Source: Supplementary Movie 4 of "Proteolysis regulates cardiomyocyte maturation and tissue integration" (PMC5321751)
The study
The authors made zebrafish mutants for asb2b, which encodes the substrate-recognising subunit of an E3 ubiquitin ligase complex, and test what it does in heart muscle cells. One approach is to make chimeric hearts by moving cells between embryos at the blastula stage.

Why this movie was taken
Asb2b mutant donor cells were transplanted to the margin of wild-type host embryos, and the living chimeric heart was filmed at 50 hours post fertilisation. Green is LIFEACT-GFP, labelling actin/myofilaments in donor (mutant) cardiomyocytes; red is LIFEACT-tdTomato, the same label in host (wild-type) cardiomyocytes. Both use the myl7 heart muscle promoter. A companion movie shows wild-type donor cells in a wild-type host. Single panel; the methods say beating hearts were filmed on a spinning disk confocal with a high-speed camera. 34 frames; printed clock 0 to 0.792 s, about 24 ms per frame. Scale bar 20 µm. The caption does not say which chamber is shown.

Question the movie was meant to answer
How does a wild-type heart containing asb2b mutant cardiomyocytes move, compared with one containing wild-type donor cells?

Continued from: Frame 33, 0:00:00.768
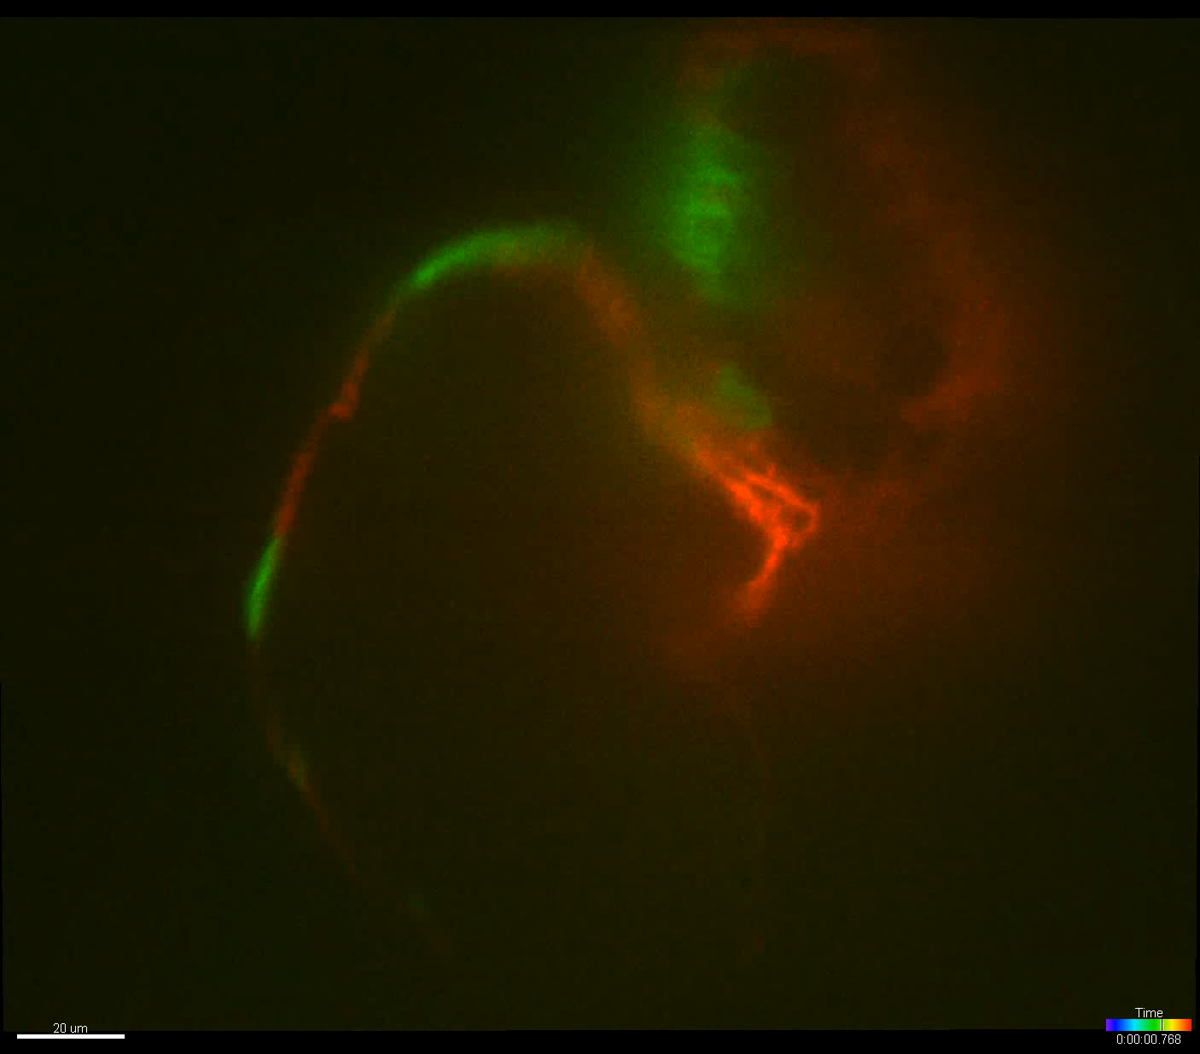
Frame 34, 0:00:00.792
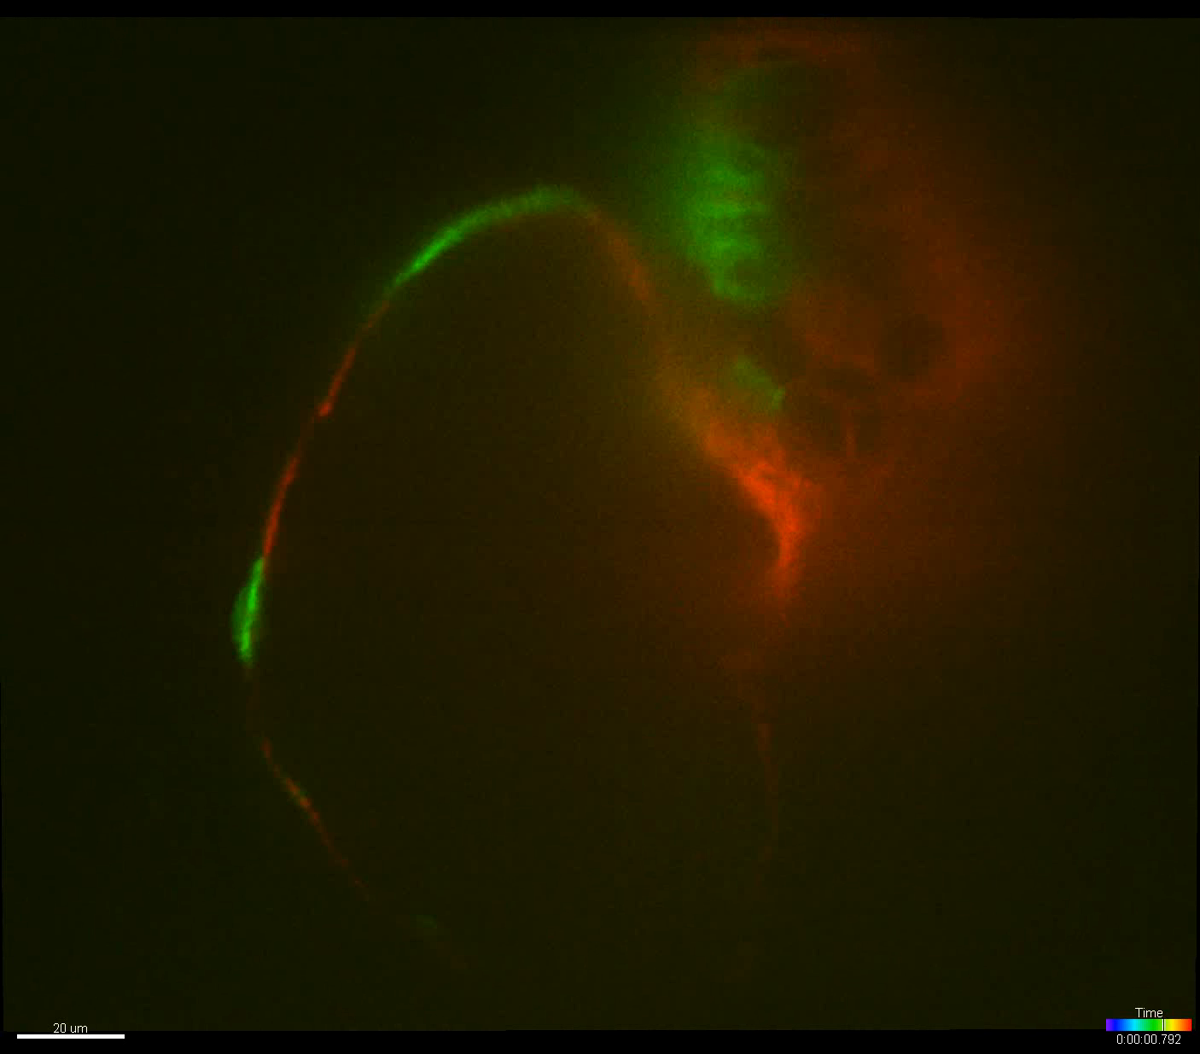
The atrium is nearly refilled and the ventricle is still squeezing, 0.264 s after the same stage of the last beat. The atrium is again about 100 by 145 µm, close to its starting size, so the movie spans roughly three cycles. Its roof rises about 6 µm, and host muscle below the atrioventricular boundary swings outward, opening its sharp fold. The ventricle's mutant group retreats about 3 µm further as the lumen narrows.

The host wall between the mutant patches gains only about 3–4 µm, reaching 55 µm, and its step smooths out. The roof mutants lengthen from about 35 to 41 µm and thin; the short mutant cell stays near 19 µm and regains its bulge. The host actin beneath the roof mutants is no longer distinct, as at this stage of the earlier beats. It may be real overlap drawn out as the wall stretches, or a tilted border turning with each beat.

Mutant and host muscle thus stay joined and rhythmic, while both atrial mutant patches repeatedly end contraction less shortened than the host wall between them. Whether that reflects weaker contraction needs wild-type donor cells measured at a matched position.

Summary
A mosaic zebrafish heart pumps rhythmically here, with asb2b mutant and wild-type cardiomyocytes sharing the wall. Atrium and ventricle are inferred from wall thickness and the order of contraction. At the start the probable atrium is relaxed and filling, stretched by incoming blood and probably by the contracting ventricle pulling on their shared boundary.

Contraction starts at the inflow end by about 0.120 s and squeezes the atrium hardest at 0.168–0.192 s, as the ventricle opens and probably fills. By 0.240 s the ventricle is taking over and the atrium recoils; by 0.288 s the atrium is nearly refilled. The squeeze returns at 0.432–0.456 and 0.696–0.720 s, and at 0.792 s the heart is back near its starting shape. Contractions come about 0.265 s apart, roughly 225 beats per minute; the first filling is only about 10 ms longer than the later ones.

Mutant cells stay attached and move with each beat. Host muscle between the two atrial mutant patches shortens from about 54 to 33 µm; the patches change length less overall.

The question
The movie answers this partly. The wall keeps a regular rhythm, and no mutant–host junction visibly opens. At the end of atrial contraction (0.192, 0.456, 0.720 s), the mutant patches are about 20–30% shorter than when relaxed, against nearly 40% for the host wall between them, and the roof mutants bow outward. But the short mutant cell matches or leads the host one frame earlier (clearest at 0.432 and 0.696 s), then holds or lengthens slightly while the host goes on shortening. Earlier activation nearer the inflow, or yielding to stronger neighbours, would both do this.

The wild-type donor movie does not separate the two cases. There the heart also beats regularly (about 0.276 s per cycle), and an atrial stretch of wild-type donor cells shortens by about 25% end to end, from roughly 64 to 48 µm, within the mutant range. Those cells also leave focus as the atrium fills, and position is not matched. A weaker mutant contraction in the atrium is therefore possible but not shown. The ventricular mutants cannot be measured reliably here.

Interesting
1. The short atrial mutant cell keeps dense actin on its lumen side and bulges outward; the bulge is lost briefly each beat during early refilling. Wild-type atrial donors in the companion movie also bulge outward during contraction and early filling, so this is probably an ordinary nucleus-containing cell body rather than poor integration. Nuclear, membrane and N-cadherin labels in both kinds of donor could test that.

2. The atrial roof mutants lengthen late in filling (0.264–0.336, 0.528–0.600 s), after the adjoining host wall has stopped. They could be more compliant, or simply relax later, being farther from the inflow. The timing repeats, but the lengths are limited by the blurred apex, by host actin under one end, and by wall moving through the plane, which visibly alters donor borders in the wild-type movie. Calcium imaging with volumetric strain tracking at matched positions would separate these.

3. The atrial roof starts rising as both ventricular walls move inward, before the inflow walls spread (0.216–0.240, 0.480–0.504, 0.744–0.768 s). Ventricular contraction may help refill the atrium by pulling. I am moderately confident of the order, less of the cause. Locally suppressing ventricular contraction while tracking blood cells would test it.

